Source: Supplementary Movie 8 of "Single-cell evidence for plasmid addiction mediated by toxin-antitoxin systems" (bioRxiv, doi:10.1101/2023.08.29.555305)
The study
The authors cut a mini-F plasmid inside living Escherichia coli with the I-SceI enzyme, made when arabinose is added, and follow single cells to test what plasmid-borne toxin-antitoxin systems do.

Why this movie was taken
It is one of a series, one per toxin-antitoxin system. Here the plasmid carries vapBC from the Shigella flexneri plasmid pINV; its toxin is known to cleave the initiator tRNA. MG1655-derived cells (FN053) sit in a microfluidic chip perfused with arabinose medium from time 0. Grey is phase contrast. Green is SopB-mNeongreen, which forms foci on the plasmid (may look yellow over red). Red is HU-mCherry, which marks the chromosome. The strain also has a sulA-bfp reporter of the SOS DNA-damage response (fire colours in the matching figure); whether it is displayed here is not stated. Single panel, one frame every 15 min, printed clock 0 to 16 h. Scale bar length not stated.

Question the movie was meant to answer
How do plasmid foci, growth, division and cell shape behave over time when a vapBC plasmid is targeted for cutting?

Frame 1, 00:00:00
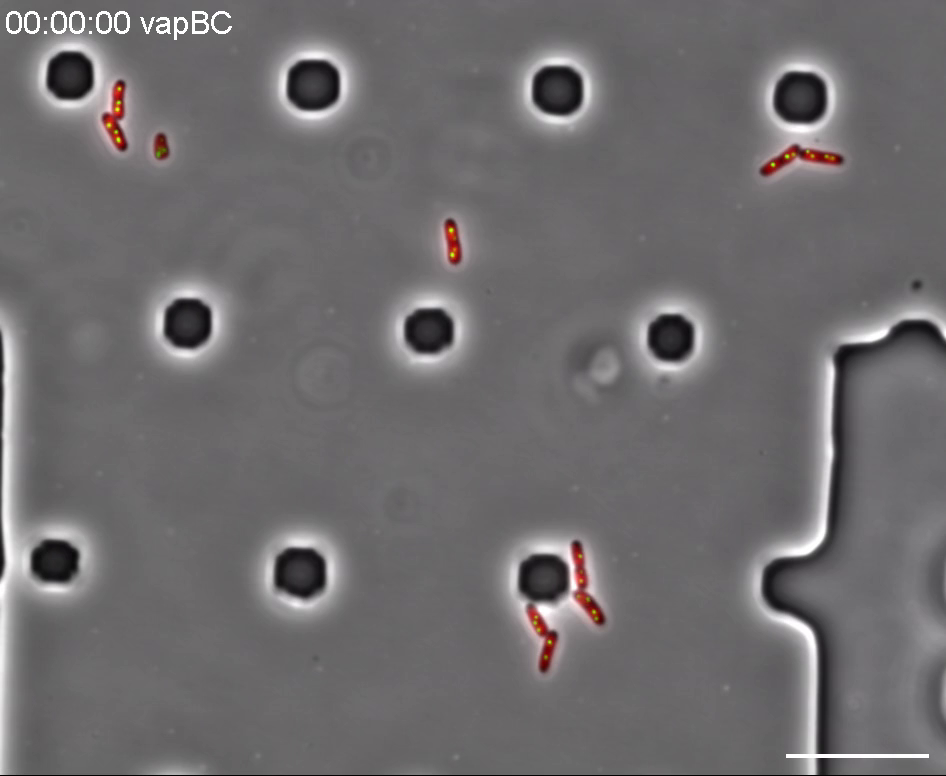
These E. coli cells each carry a mini-F plasmid, a low-copy replicon that survives by active partition. SopB loads onto the plasmid's centromere and spreads along the DNA, and the ATPase SopA uses the nucleoid as a track to space the copies, so each daughter should inherit one. Each SopB-mNeongreen focus therefore reports one plasmid or a small cluster, while HU-mCherry shows the chromosome. The plasmid also encodes vapBC. VapB normally holds the toxin VapC inactive and, in related systems, is the less stable partner, so it needs continuous resupply from the plasmid. Arabinose will now induce I-SceI, and the cut ends should expose the plasmid to RecBCD degradation. If VapB then runs out, freed VapC could cleave initiator tRNA and block translation initiation, stopping growth.

At time 0 the plasmid is still present and partitioned. Most of the roughly ten cells hold two to four discrete foci spaced along the nucleoid, often near the quarter positions, as expected after replication and segregation. The cells are short, regular rods, several in end-to-end pairs that probably divided recently, and one is visibly constricted with a focus in each half. Nothing suggests filamentation or arrest. One small, stubby cell has a less distinct SopB signal, and may be unhealthy or tilted.

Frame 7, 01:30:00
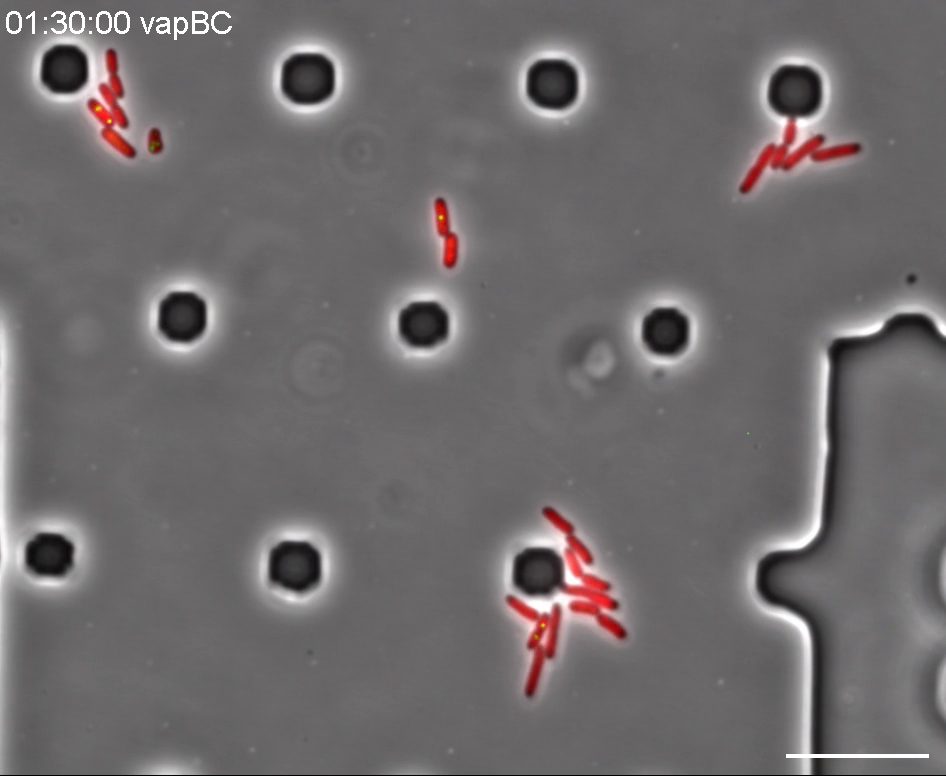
I-SceI is now eliminating the plasmid from most cells. Nearly all rods still hold SopB-mNeongreen foci at 0:15, several have lost theirs by 0:30, and most of the rest follow by about an hour. Loss at that speed, often of every focus in a cell, is too fast for missegregation or dilution and fits cutting followed by degradation, probably by RecBCD. Some cells briefly show a diffuse glow after losing foci, probably SopB released from the vanished centromere DNA.

Timing varies between cells. The lone central cell divides, and one daughter loses its foci while its sister still has one at 1:30. One cell in each of two other clusters keeps foci, perhaps through weaker induction or an uncut site.

Plasmid-free cells still grow and divide as regular rods. Total cell area has doubled, and nine rods, several already constricted at the start, have become about two dozen without filamentation. Existing VapB probably still restrains VapC, though this is too early to exclude later toxicity. The stubby cell has not grown since before plasmid loss, so VapC release by cutting is an unlikely cause.

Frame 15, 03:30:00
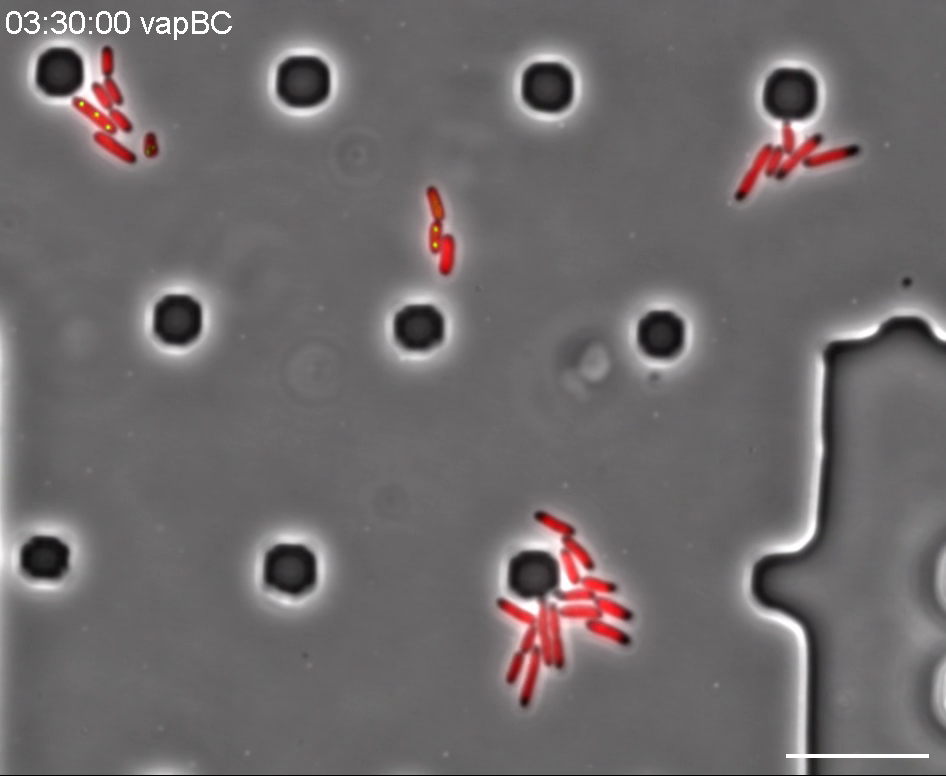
Loss of the plasmid now stops growth. Cells that lost their foci by 1:30 lengthened by only about a tenth to a fifth in the next two hours, mostly early on, and only one clear division is seen among them, whereas cells with foci still grow. The central sisters make a natural comparison: the plasmid-free one gains about a tenth in length, while the other replicates its plasmid (one focus becomes two), nearly doubles and divides. Sharing the same medium, they argue against starvation or arabinose itself. Probably VapB has now decayed without resupply, freeing VapC to cleave initiator tRNA, although these two cells alone cannot exclude the loss of another plasmid function.

The arrested cells stay short rather than filamenting, as a block on overall biosynthesis would predict. Several have dark poles without HU-mCherry, perhaps because the nucleoid has compacted, as it does under the translation inhibitor chloramphenicol (PMC4488752).

Cutting continues in late cells. One in the largest cluster divides, and its daughters lose their foci to a fading SopB glow by 2:30. Both then keep elongating, and one divides again around 3:30, so a freshly cured cell can still complete a division. One daughter of the central division has the same glow, while its sister keeps two foci.

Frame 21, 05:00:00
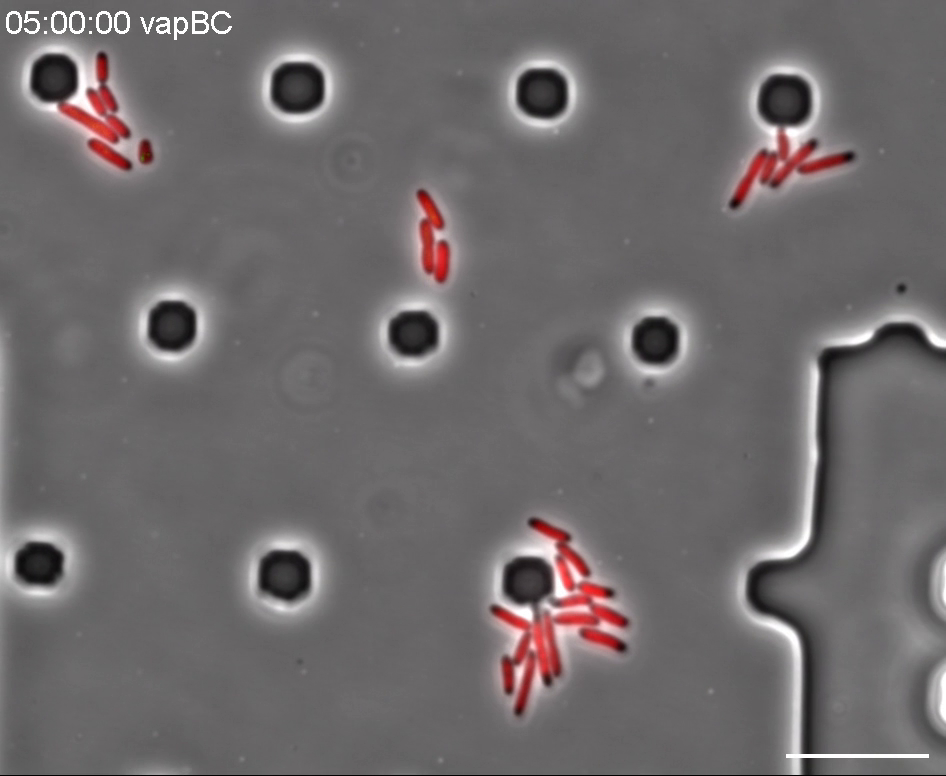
I-SceI has now removed the plasmid from the last growing cells. The long cell in the upper-left group goes from three SopB foci to one by 3:45 and to a diffuse glow by 4:00, and the focus-bearing central daughter loses both foci by 3:45. The glow fades over the next hour, probably as free SopB is diluted by growth and perhaps degraded, with no plasmid left to make more.

These late losers keep elongating after their foci vanish: the central daughter lengthens by well over half and has begun to constrict at midcell by 5:00, and the upper-left cell gains nearly a third. The other central daughter, cured by 3:00, and a rod in the largest cluster, cured by 2:30, also lengthen further. Their plasmid-free neighbour in the centre, cured hours earlier, barely changes. This repeats the delay seen in the first cells and fits residual VapB protecting a cell until it decays, rather than cutting itself stopping growth.

Early-cured cells add essentially no length and do not clearly divide. They stay intact and keep HU-mCherry, so this looks like stasis rather than lysis. Only the stubby, non-growing cell retains obvious SopB signal.

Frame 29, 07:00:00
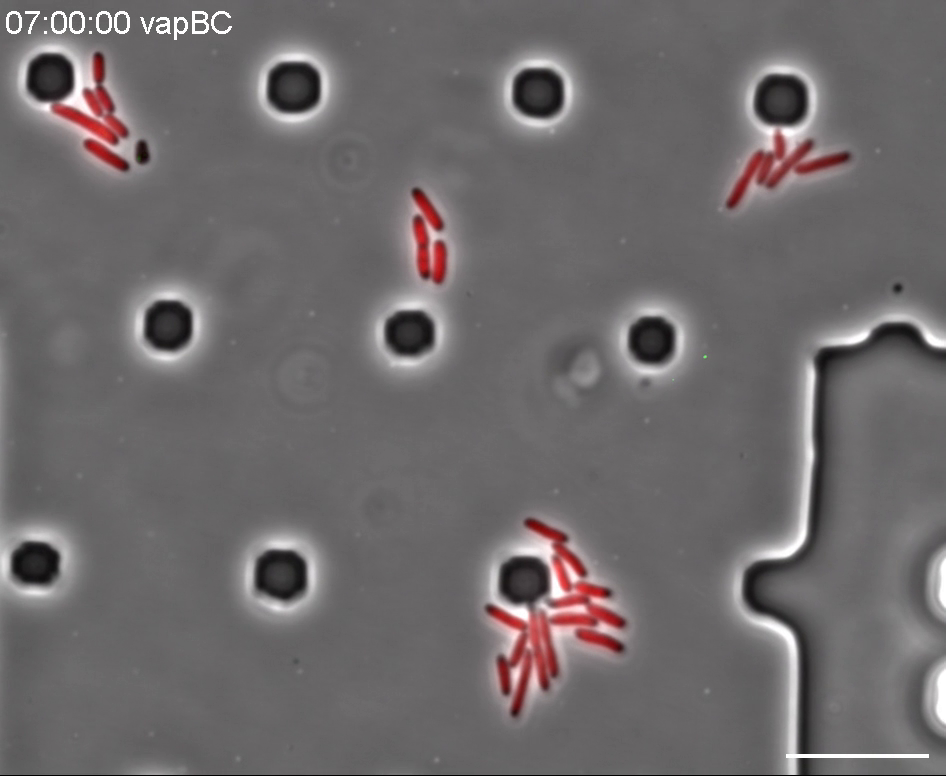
VapC-type arrest now appears to extend to almost the whole population: no rod clearly separates over these two hours, and the early-cured clusters keep the same number and size. The late losers, which were still elongating at 5:00, have also slowed sharply. The long upper-left cell barely lengthens, as expected if its residual VapB has run down. The two late-cured central cells are the exception, each gaining a further tenth or so. One of them was already constricted at 5:00 and still has not separated, while a gap in HU-mCherry at its midcell suggests that its nucleoids have segregated. Either a slow division or a stalled one could look like this.

No SopB foci return, so no intact plasmid has re-established. The arrested cells neither filament nor visibly lyse, which continues to favour stasis over an SOS-type division block or killing, although intact shape does not prove viability.

The stubby cell loses about three-quarters of its HU-mCherry between 6:45 and 7:00, while its body stays dense and some of its dim SopB signal remains. Its neighbours dim only gradually, so this is a real event in that cell. Loss within 15 minutes is too fast for dilution in a cell that is not growing, and probably means that its envelope was breached and it died.

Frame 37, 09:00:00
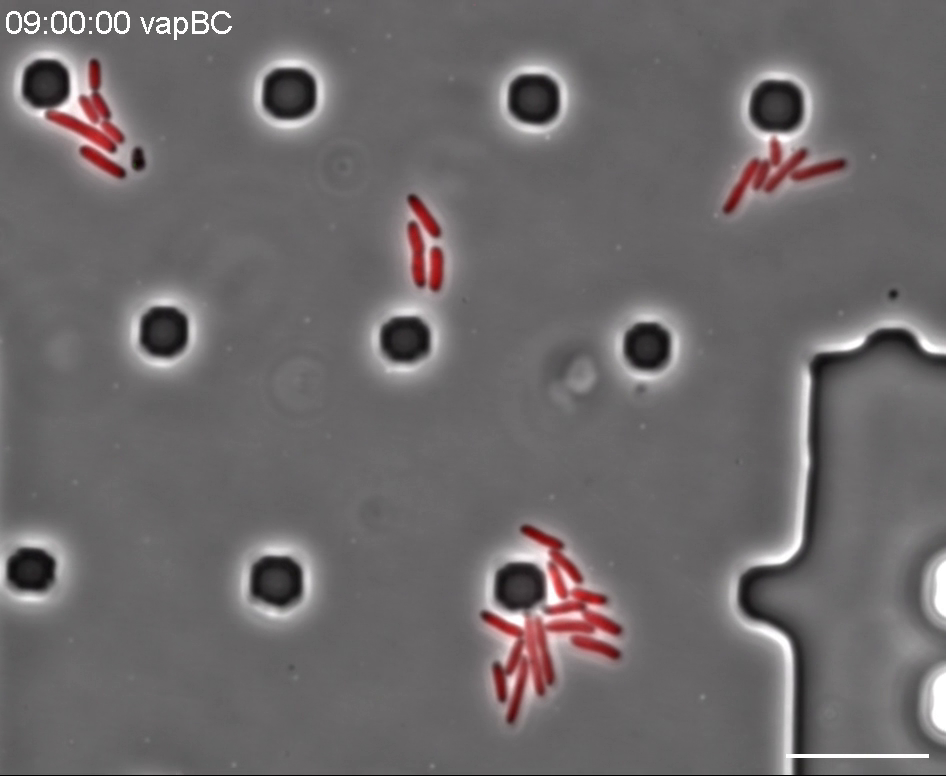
The population now sits in a stable growth arrest. Over two hours no cell clearly divides, and both early-cured clusters keep the same cells at almost the same length. No SopB foci return, so there is no intact plasmid to resupply VapB. Continued tRNA cleavage by free VapC would explain why growth does not resume, although toxin activity is not measured here.

The constricted central cell gains only a few percent in length, and its halves have not clearly separated about four hours after the constriction appeared. Its division has therefore probably stalled. Septum building also needs new protein, so a translation block could stop it partway.

The arrested rods keep their outlines and HU-mCherry, still favouring stasis over lysis. The stubby cell remains dark, without HU-mCherry and with only a trace of SopB, so its loss was lasting and it is probably dead. Because it was already not growing before cutting, it is poor evidence for VapC killing.

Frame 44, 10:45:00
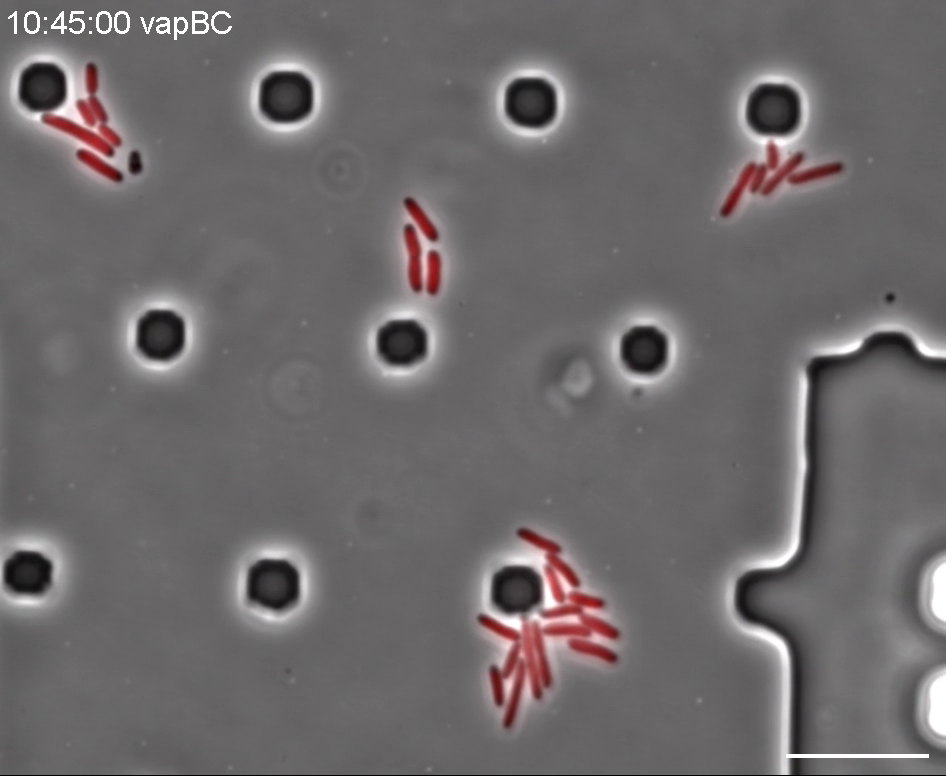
The arrest holds without any visible escape. Over these 105 minutes no cell measurably lengthens or divides, and every cluster keeps the same cells in the same arrangement. No SopB focus returns. The late losers now match the cells cured hours before them, so the extra growth they had after cutting was a delay rather than resistance, as expected if it lasted only as long as their VapB. A related vapBC is known on the F plasmid, including where F is integrated in an E. coli chromosome (PMC11796401), but MG1655 lacks F, so a cured cell here probably has no other source of VapB to neutralise the toxin.

The constricted central cell still has not separated. E. coli in active growth usually completes septation within tens of minutes, so nearly six hours in this state strengthens the case for a stalled division.

The rods keep their shape, density and HU-mCherry, which fits intact but non-growing cells; whether they could recover is untested here. The stubby cell stays dark and without HU-mCherry, consistent with death.

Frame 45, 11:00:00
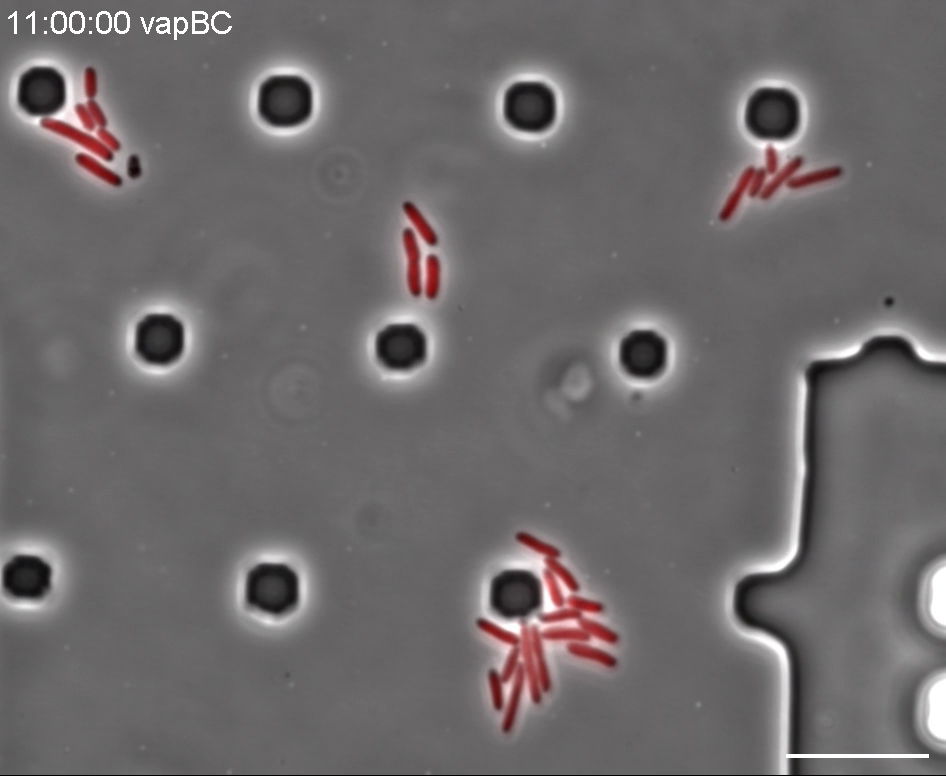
The arrested population does not visibly change in these 15 minutes: no cell lengthens, divides or lyses, no SopB focus returns, and the whole field has only drifted slightly. At the pace seen before the arrest, when total cell area doubled in 90 minutes, a growing rod would lengthen by only about a tenth in this time. The interval therefore adds little by itself, but it extends a standstill that has lasted for hours.

The constricted central cell is still joined, in line with a stalled division. The rods keep HU-mCherry and their dense bodies, so their envelopes are probably intact. That fits continued inhibition by free VapC, though the retained marker could simply be old, stable protein that is no longer diluted by growth, and says nothing about whether the cells still make protein or could recover. The stubby cell remains dark and without HU-mCherry.

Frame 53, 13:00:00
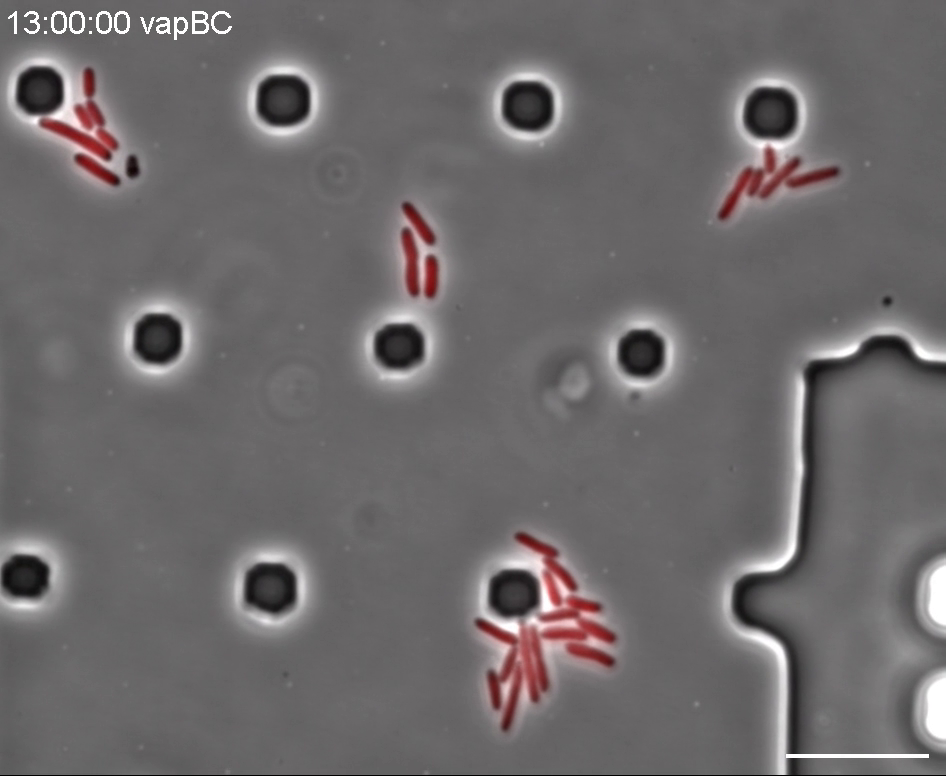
The arrest persists with no visible escape. Over these two hours no cell lengthens, divides or lyses, and no SopB focus returns. At the pre-arrest pace this was time for more than one doubling, so even a single recovered cell should have stood out, which makes this standstill more informative than the last 15 minutes.

The block probably sustains itself. With the plasmid gone there is no vapB gene to make fresh antitoxin, and a cell that does not grow cannot dilute the VapC it already holds. Reversal would then depend on the toxin slowly degrading, which this movie does not measure.

The central cell remains constricted but joined, and the rods keep dense bodies and HU-mCherry, slightly dimmer across all clusters, which is too small and uniform to read as DNA loss. Intact envelopes still fit stasis, but cells that died without lysing could look the same.

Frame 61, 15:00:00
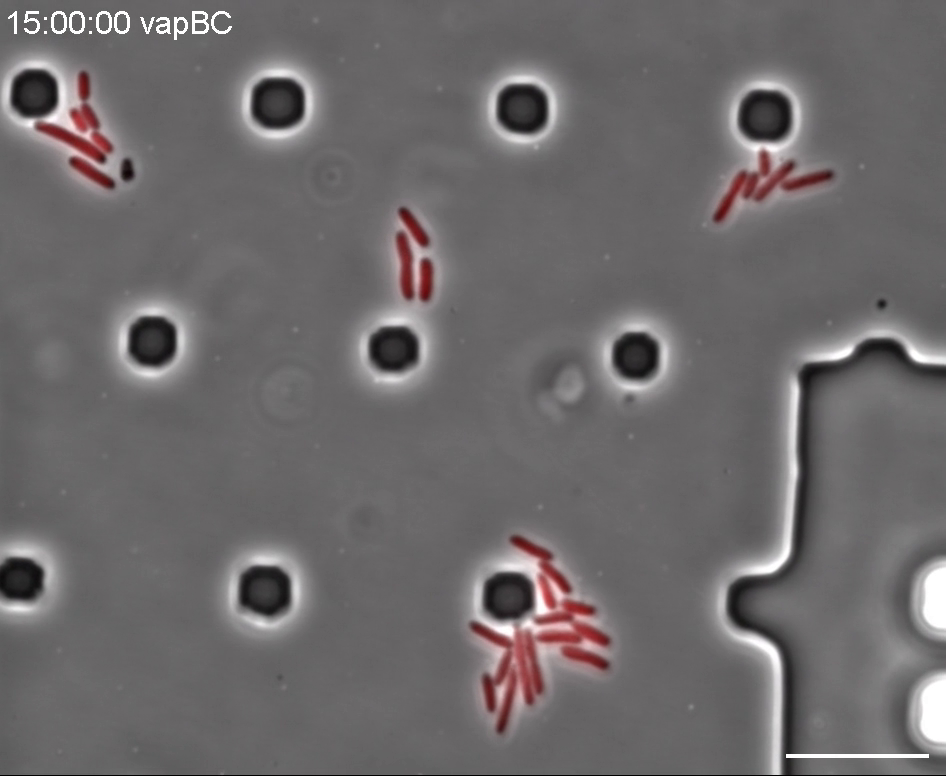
The arrest continues unchanged: over these two hours no cell lengthens, divides or lyses, and no SopB focus returns, so the earliest-cured cells have now stood still for roughly eleven hours. No resistant or recovering subpopulation has emerged among these few dozen cells, although a rare escaper could be missed in so small a sample.

The cells are also frozen at very different lengths. In the upper-left cluster the long rod remains well over twice as long as its shortest neighbours, and the central cell is still constricted but joined. A block at one cell-cycle step, such as septation, would let cells keep elongating; a general loss of translation initiation would instead hold each cell near the size and stage it had reached. This pattern fits the second, and so free VapC, but does not identify the toxin as the cause. Retained HU-mCherry and dense bodies still cannot tell dormancy from death without lysis.

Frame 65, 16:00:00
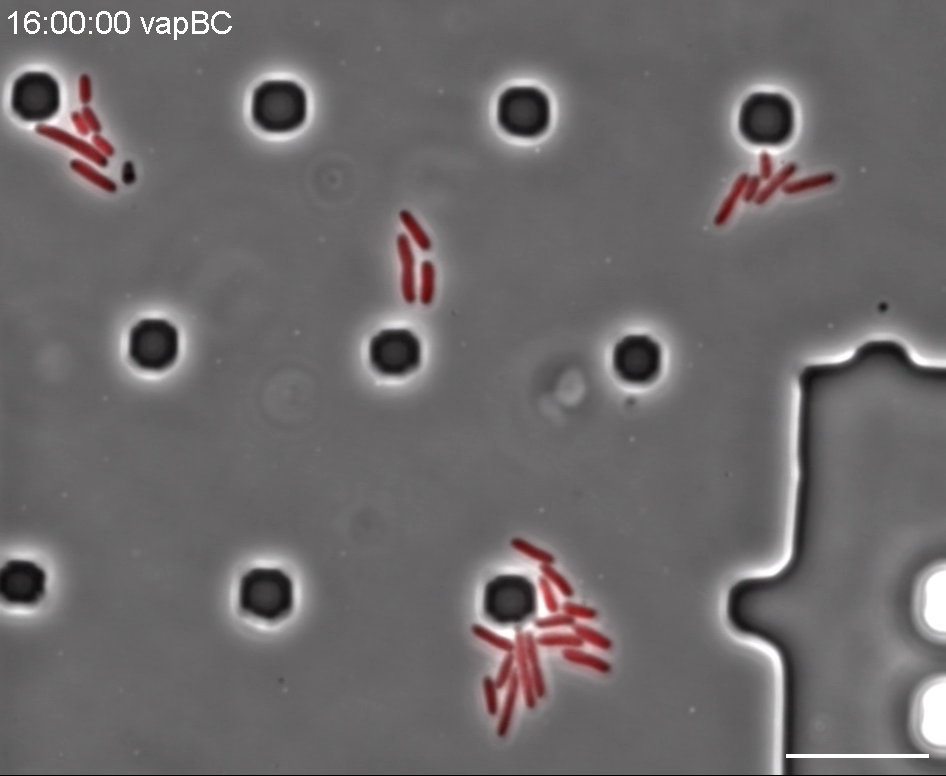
The arrest lasts to the end of the movie: in this final hour no cell lengthens, divides or lyses, no SopB focus returns, and the constricted central cell is still joined. An hour adds little on its own, but the first-cured cells have now barely grown for about twelve hours.

Across the movie, cutting removed the plasmid quickly, cells kept growing for a while, and then stopped as short rods of mixed lengths without filamenting. That order fits VapB decaying after its gene is lost and freed VapC blocking translation initiation. In the study's empty-vector movie most cells lose their foci within a similar hour or two yet keep dividing and fill most of the field by 7:00, so cutting and curing alone do not cause this arrest. That points to vapBC, although toxin activity itself is not measured.

Just under thirty rods keep their shape and HU-mCherry, so the outcome looks like lasting stasis rather than lysis. Whether they could regrow if VapB were restored is untested.

